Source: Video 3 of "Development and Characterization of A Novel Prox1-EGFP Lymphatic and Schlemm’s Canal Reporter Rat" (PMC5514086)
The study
The authors made a transgenic Sprague-Dawley rat carrying a mouse Prox1-EGFP BAC, and use it to view and functionally test lymphatic vessels, including collecting lymphatics of the mesentery.

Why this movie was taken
It belongs to the ex vivo functional tests of mesenteric lymphatics. A vessel is dissected, cannulated on two micropipettes and held at 37 °C with controlled input and output pressures. Green is EGFP under the Prox1 promoter, marking the lymphatic endothelial layer of the wall and the valve leaflets. Imaging for these tests was by spinning-disk confocal (488 nm excitation, camera at 30 fps). One panel, with black bands above and below; no clock, scale bar or pressure trace in the frames shown. The paper gives no caption for this video, so it is unsure whether it records a contraction test (standard Krebs buffer) or a valve test (calcium-free Krebs, which blocks contractions), and what pressures were applied.

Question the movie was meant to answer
How do the vessel wall and the valve leaflets behave over time in an isolated, pressurised lymphatic vessel from this rat?

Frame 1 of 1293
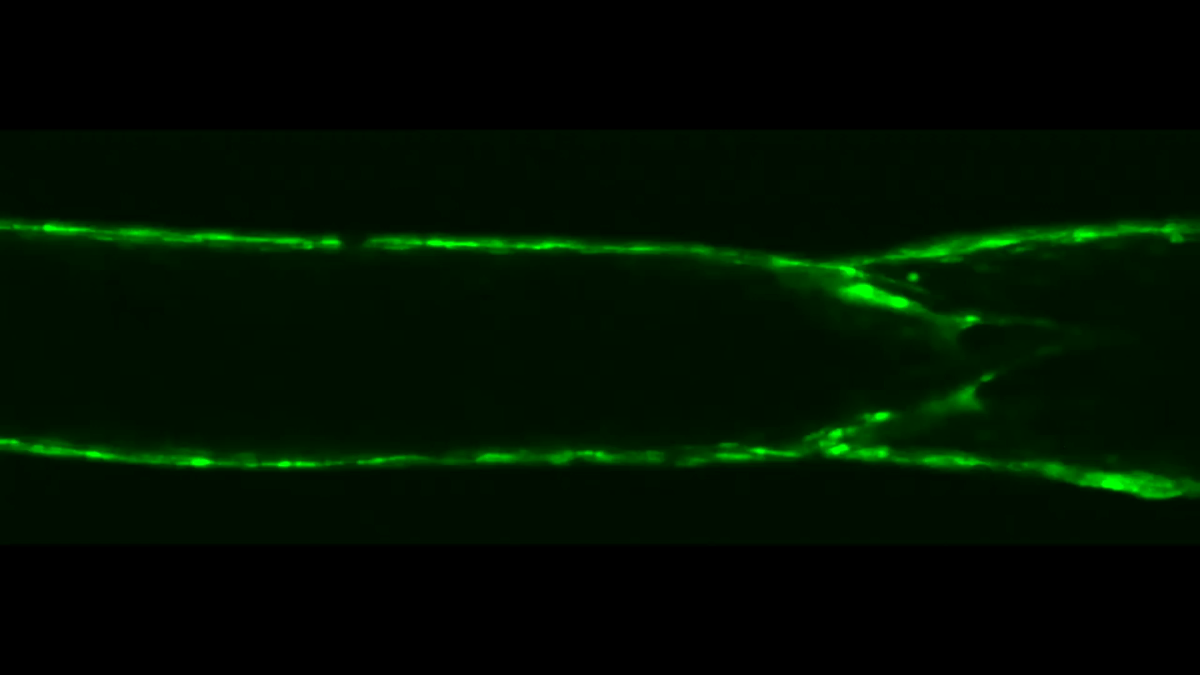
This is a mesenteric collecting lymphatic, a vessel that pumps its own lymph. Prox1-EGFP marks the endothelium, so the optical section shows the lining as two thin lines around a dark lumen; the muscle that would squeeze it lies outside, unlabelled. A bicuspid valve springs from the wall, its two leaflets converging into a funnel that points downstream, with a sinus pocket behind each where the wall flares outward. In collecting lymphatics generally, muscle action potentials bring in calcium and drive phasic contractions. Forward pressure parts the leaflets, while back-pressure fills the sinuses and presses them shut, so each squeeze moves lymph one way.

The experiment asks how wall and leaflets move under controlled pressure. If the bath contains calcium, the wall may contract; without it, only imposed pressure should move the valve.

For now the vessel is distended, its walls smooth and well apart, and the valve looks open, with a clear gap between the leaflets, although their faint downstream edges approach each other and may meet outside this plane. Bright cells at the leaflet bases fit the high Prox1 known in valve endothelium. The small round body in one sinus is probably a loose labelled cell or fragment, a possible flow tracer. One frame cannot reveal contraction phase.

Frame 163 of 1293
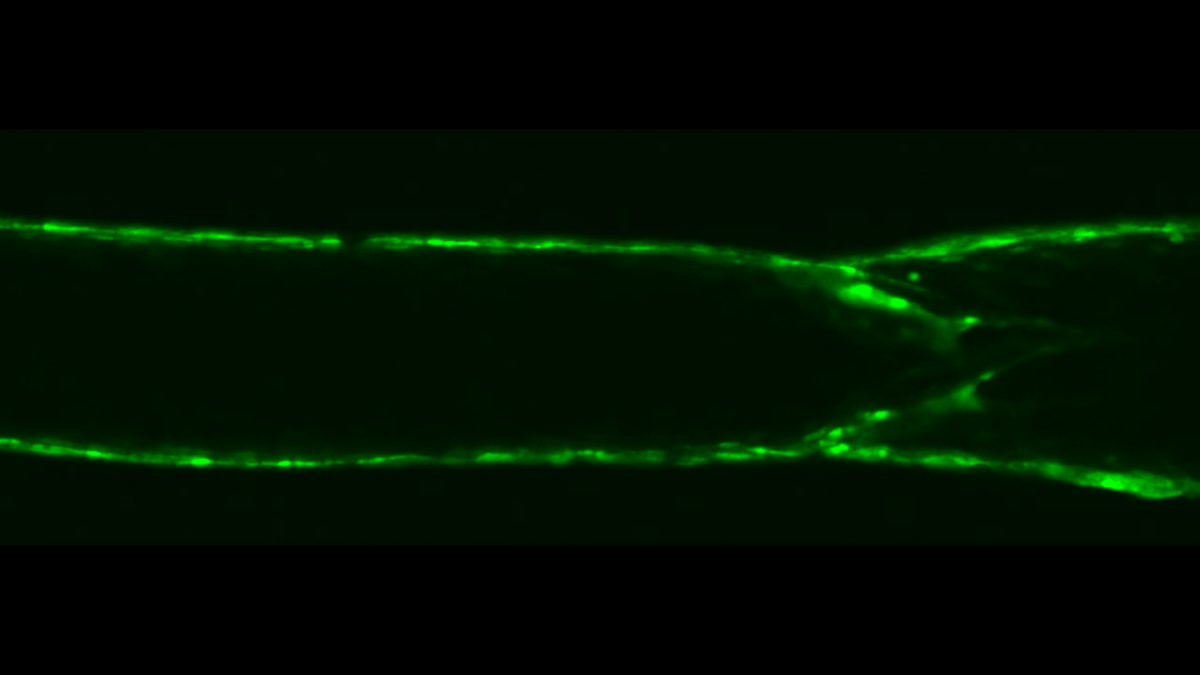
The vessel wall is holding steady while the valve leaflets have only just started to move: the muscle is not shortening, and the pressure difference across the valve is probably changing very slowly if at all. Both walls keep the same separation to within about 0.3%, and the leaflet bases stay where they were. Over roughly the second half of the interval the free parts of both leaflets creep inward, narrowing the gap between their labelled spots by about 5%, and the faint inner margin of one leaflet spreads a little into the lumen. The valve remains open.

If playback matches the 30 fps capture, this is about five seconds. Rat mesenteric lymphatics in calcium-containing buffer commonly contract several times a minute, so this quiet wall could be a diastolic pause between beats or the passive state of calcium-free Krebs. The creep without any wall shortening leans toward a slowly changing imposed pressure, but does not decide it.

The small body in the sinus has hardly drifted, so it is probably stuck to the leaflet or wall, or sits in nearly still fluid; my suggestion that it might trace flow now looks weaker. Its stillness says little about flow through the central opening, where no labelled particle is visible.

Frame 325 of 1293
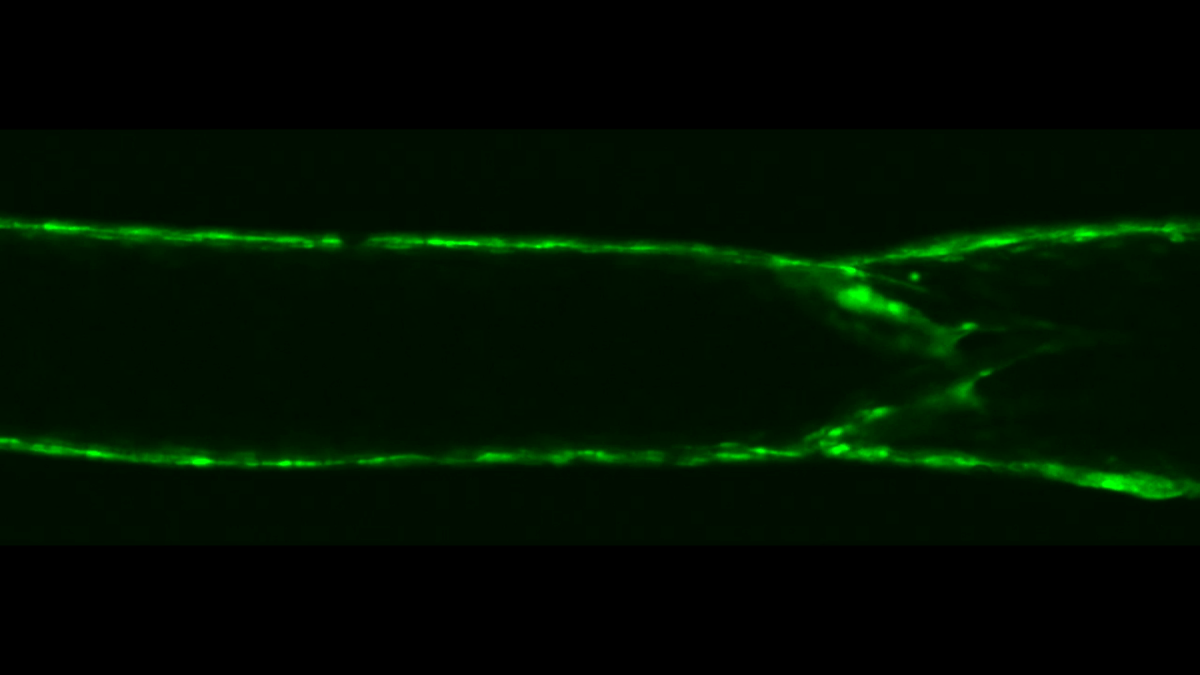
The valve has begun to move toward closure while the vessel wall stays passive. Both leaflets drift inward, the one with the large bright base cells moving further, and the gap between their labelled middle parts narrows by roughly a sixth. The drift is slow at first and quickens toward the end, but a dark passage remains, so the valve is not visibly shut.

The walls upstream and around the sinuses keep their spacing, so no contraction is driving this. Probably the pressure difference across the valve is shifting, with downstream pressure rising relative to upstream and pushing these thin, flexible leaflets inward from the sinus side. An already distended lymphatic wall is stiff, so it could hide such a change. This leans toward a valve test with imposed pressure, though without a trace I cannot confirm it.

The small body stays put as the nearby leaflet moves away, making attachment to that leaflet's mobile part less likely than I suggested.

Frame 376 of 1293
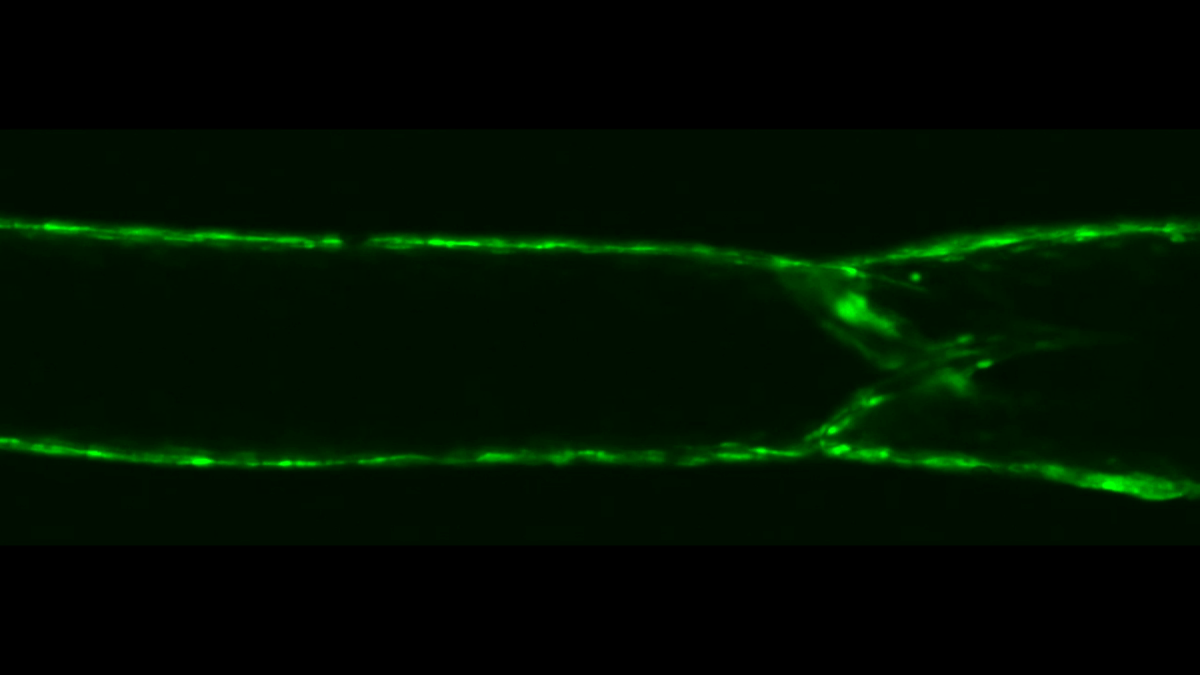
The valve closes, in two stages. The leaflets first keep creeping inward, then swing together abruptly within roughly the last 20 frames, about half a second if playback is 30 fps. Their middle portions now meet along a downstream-pointing seam, and the dark passage between them is gone in this plane. The leaflet with the large bright cells bows inward and slightly upstream, as expected if pressure in the sinus exceeds that in the upstream lumen.

The slow-then-fast course suggests a threshold. Probably, as the gap narrows, its resistance rises and more of the pressure difference falls across the leaflets, speeding their apposition. In other rat mesenteric lymphatics, valves are biased open and need more back-pressure to close when the vessel is distended, as here.

The visible walls still do not constrict. This strengthens the case for imposed outflow pressure, although a contraction beyond the field could also raise it. Apposition does not prove a seal without upstream pressure or flow data.

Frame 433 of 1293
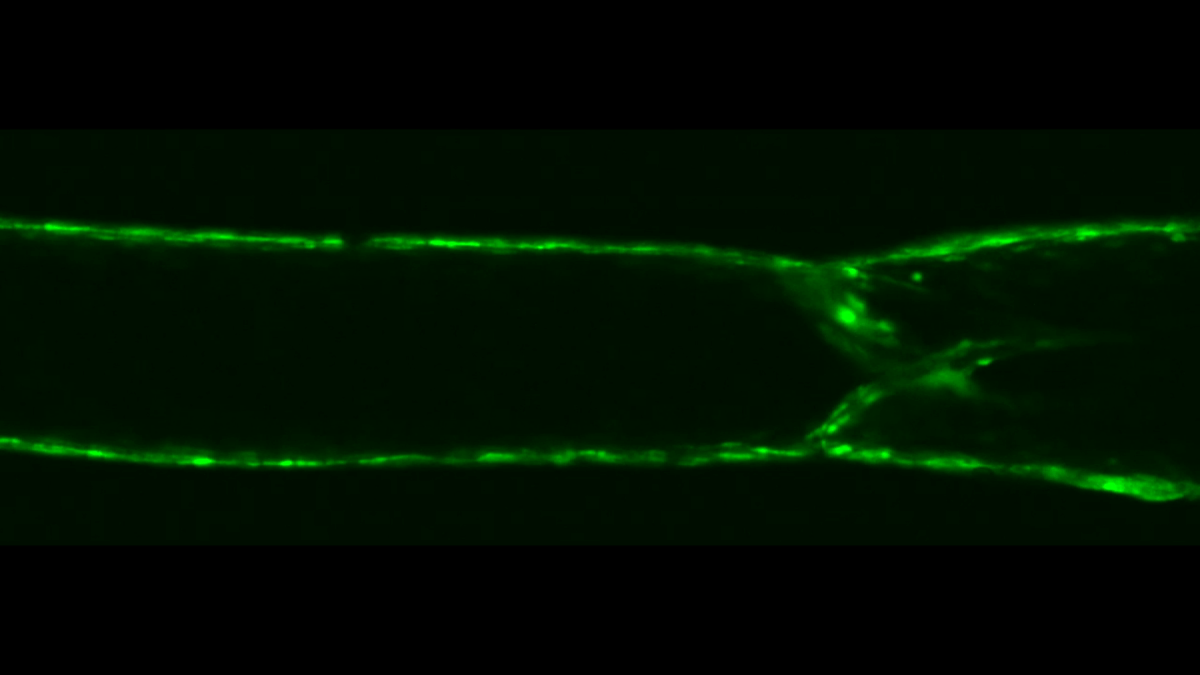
The closed valve takes up load as pressure builds behind it, and the two sides of the valve part company. The sinus widens steadily by about 1%, while the vessel upstream narrows by about 0.2 to 0.3%. Before closure the two sides had hardly changed, so this split suggests that the leaflets now hold outflow pressure back from the upstream lumen. In mouse lymphatics, upstream pressure likewise falls sharply when a valve shuts during an outflow-pressure ramp, and only the downstream side distends (PMC11343601).

The leaflets keep bowing toward the upstream lumen. The one with the large bright cells does most of its remaining travel in the first 20 to 30 frames, whereas the near-base part of its partner goes on steepening for nearly two seconds (at 30 fps). Neither turns inside out, so tension in the leaflets and their attachments probably rises to match the load. In the last few frames both ease back slightly and the sinus begins to narrow, so unloading has started.

The bright mass on one leaflet resolves into separate spots, probably because the leaflet has tilted through the focal plane; Prox1 promoter activity would not change this fast. The small body shifts slightly downstream as the sinus fills, so it is probably tethered to something that is being stretched.

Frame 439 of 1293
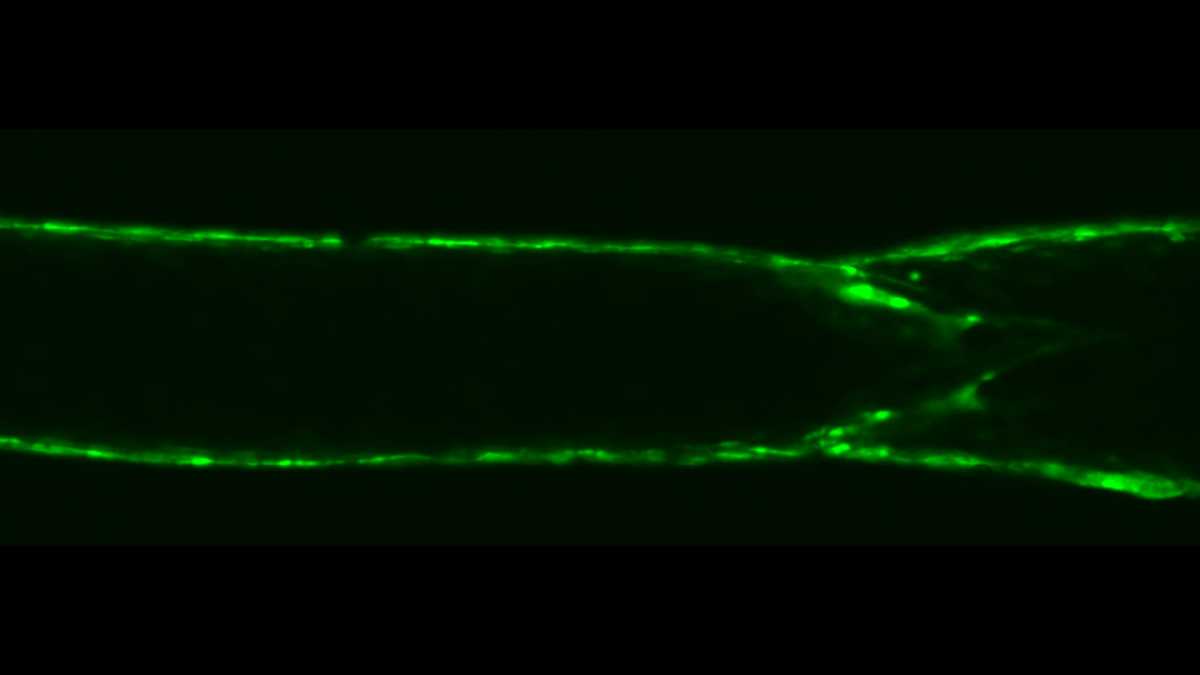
The valve springs open: in about six frames, roughly 0.2 s at 30 fps, the leaflets part from near-contact and swing back toward their sinuses, leaving a wide dark passage between their middle portions. They peel apart from the upstream side first, with the downstream part of the seam separating last.

The closing pressure difference has been released quickly, because the sinus shrinks by about 1% in the same frames while the upstream vessel regains about 0.2% of its width. Stretched leaflets would then recoil toward their open resting shape, and any forward pressure would help. This opening is much quicker than the slow approach to closure, as expected if outflow pressure was raised gradually and then dropped. The opposite changes on the two sides of the valve do not look like muscle relaxing along the visible segment; a contraction outside the field is not strictly excluded.

The separate spots on one leaflet merge back into two elongated bright cells, supporting reversible tilt through the focal plane. The small body shifts only slightly upstream although the leaflet sweeps toward its sinus, so it is probably tethered, and its near-stillness was poor evidence for low flow there.

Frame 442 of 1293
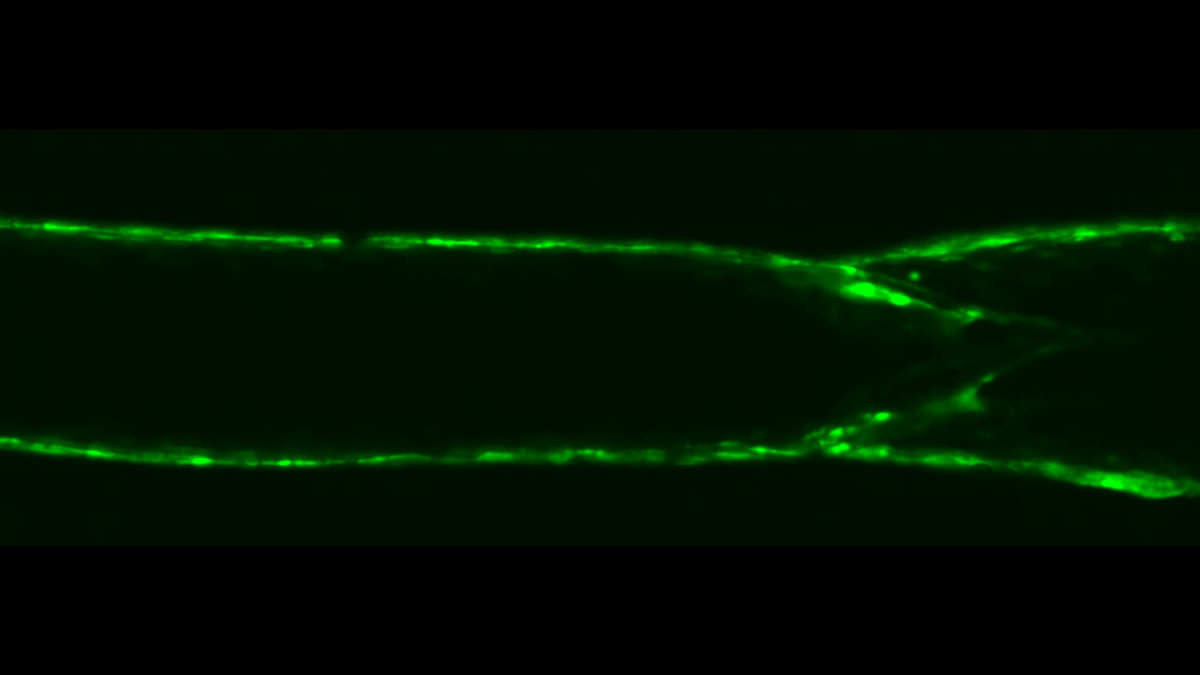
The valve is finishing its opening, and the movement is already slowing. Over about three frames (0.1 s at 30 fps), the leaflet with the large bright cells settles a little further toward its sinus, mainly along its free middle part, while its base stays anchored. The opposite leaflet has nearly stopped. The lagging leaflet is also the one that travelled further during closure, so it probably had more stretch to recover.

This leaflet also straightens: the hazy sheet near its bend thins into a sharper line, as expected if it unfolds and turns edge-on to the focal plane. A fast start followed by a decelerating finish fits elastic recoil damped by the surrounding fluid, with the driving force fading near the resting shape; forward flow may help hold the leaflets apart.

The faint downstream edges still converge, so the outlet's true width is uncertain. The walls remain passive.

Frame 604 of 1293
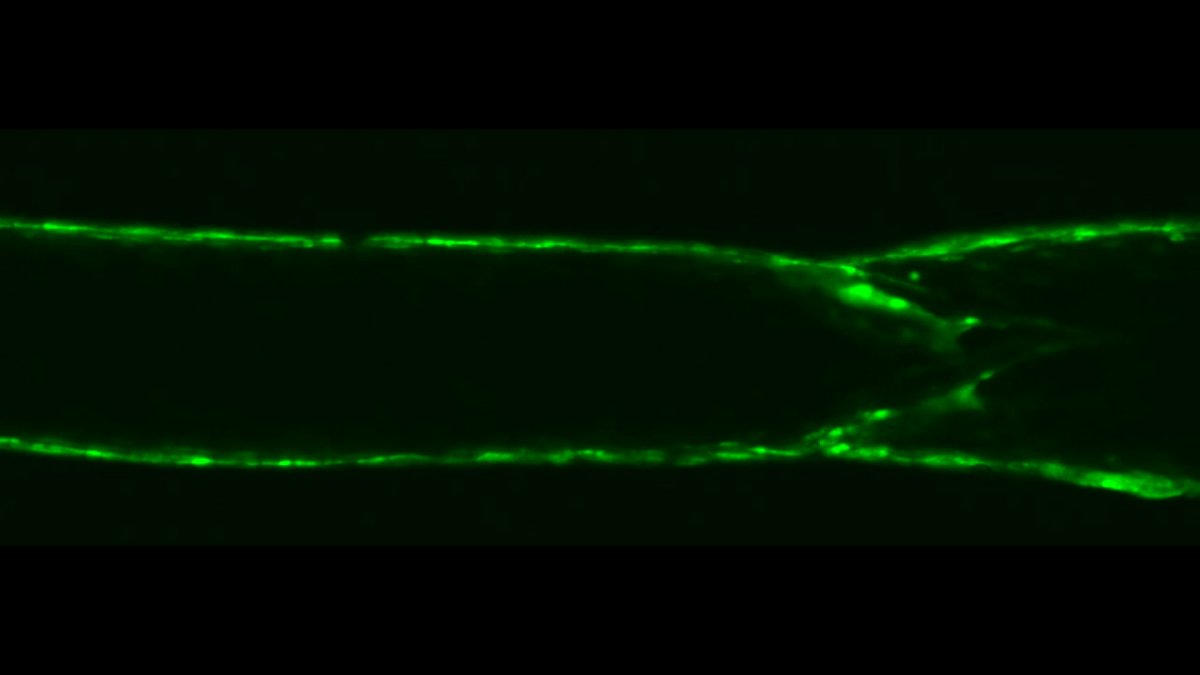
The valve stays open and settles after a brief overshoot, before a new slow drift begins. The leaflet with the large bright cells first moves a trace further toward its sinus, then swings back toward the lumen, reaching a resting pose within about 12 to 15 frames (0.4 to 0.5 s at 30 fps). The opposite leaflet also overshoots, about half as far, and returns in step. The hazy sheet at the first leaflet's bend reappears, as expected if it tilts or folds through the focal plane again.

Frame 442 therefore caught the leaflets beyond their resting position, not simply nearing it as I wrote. Probably a brief forward surge followed pressure release, and the leaflets sagged back as flow faded.

The resting pose then lasts for a second or two. After that both leaflets creep inward, slowly at first and a little faster toward the end. That gathering pace resembles the early part of the first approach to closure, so outflow pressure is probably rising again; the early sag and this later creep look like two separate processes.

The walls change by less than about 0.4%. About 20 s without a visible contraction further favours calcium-free Krebs, though a slow contraction rhythm remains possible.

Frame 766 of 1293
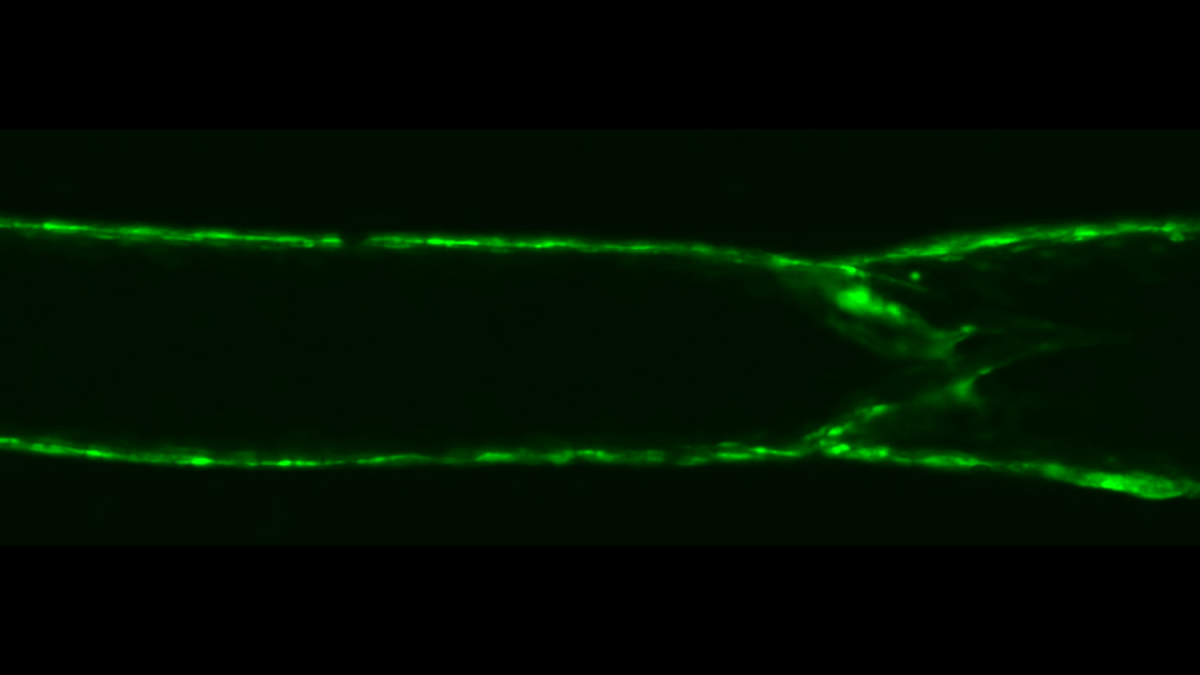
The valve is approaching closure a second time. Both leaflets creep inward through the whole interval and gather speed gradually, with the fastest movement at the end. The free part of the leaflet with the large bright cells covers nearly twice the distance of its partner, and the gap between their labelled middle parts narrows by about a quarter. A dark passage remains, so the valve is not visibly shut.

This repeats the earlier course: the same leaflet moves further, motion accelerates, and its bright cells again begin to break into spots as the hazy sheet spreads toward the lumen, probably as it tilts through focus. The walls keep their spacing to within about 0.5%, so the likeliest driver is again outflow pressure rising against a passive vessel, as in a repeated valve test. The late creep I noted before was then the start of the same rise. The leaflets evidently remain mobile after their first closure and release.

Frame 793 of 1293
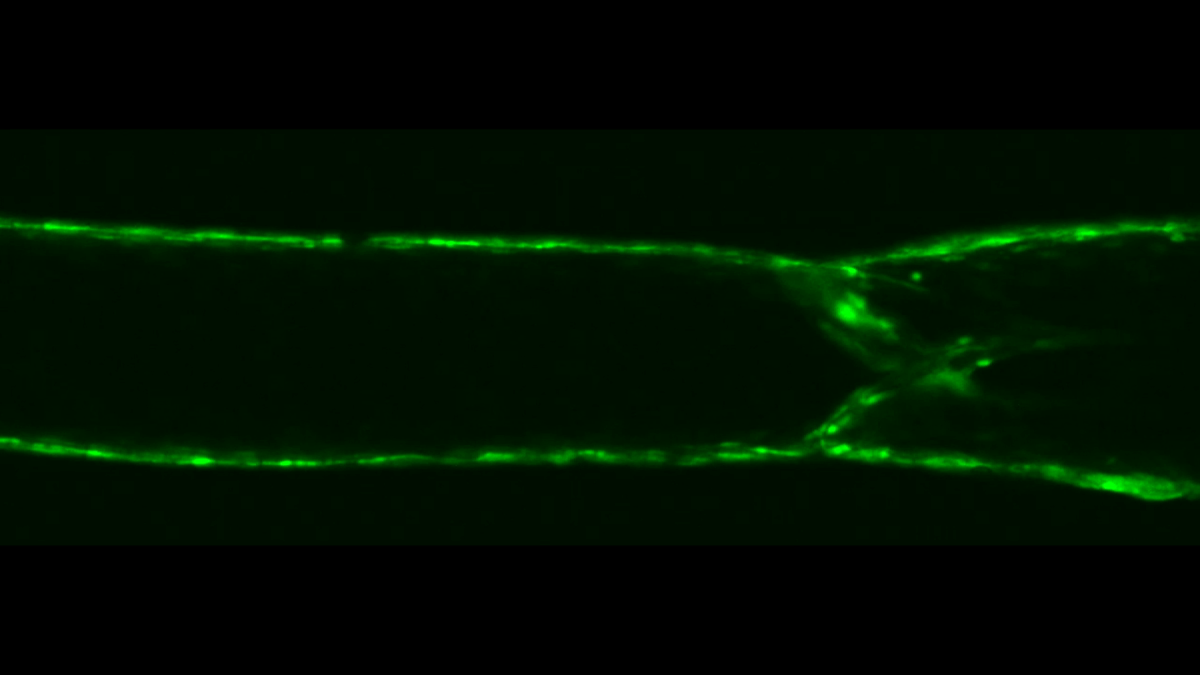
The valve closes a second time, and the leaflets begin to take up load. Both swing inward together, fastest over roughly the first 20 frames (about 0.7 s at 30 fps): the sheet of the leaflet with the large bright cells bows into the lumen while the near-base part of the opposite leaflet steepens at the same time, and the dark passage between their middle portions disappears. The opposite leaflet does not wait for contact. Both then go on bowing more slowly toward the upstream lumen, each probably pushed from its own sinus.

As the gap shuts, the sinus begins to widen, by about 0.5%, while the vessel upstream starts to narrow slightly. Pressure is therefore probably rising behind the leaflets and no longer passing freely upstream, as in the first closure, and no contraction is visible.

The final swing takes about as long as in the first closure, and the bright cells split into spots again, so the leaflets repeat both their motion and their tilt through focus. This repeatability fits a passive valve crossing a pressure threshold, most likely in a repeated outflow-pressure test. Without a pressure trace, I cannot say whether the threshold was the same, or exclude a small leak through the seam.

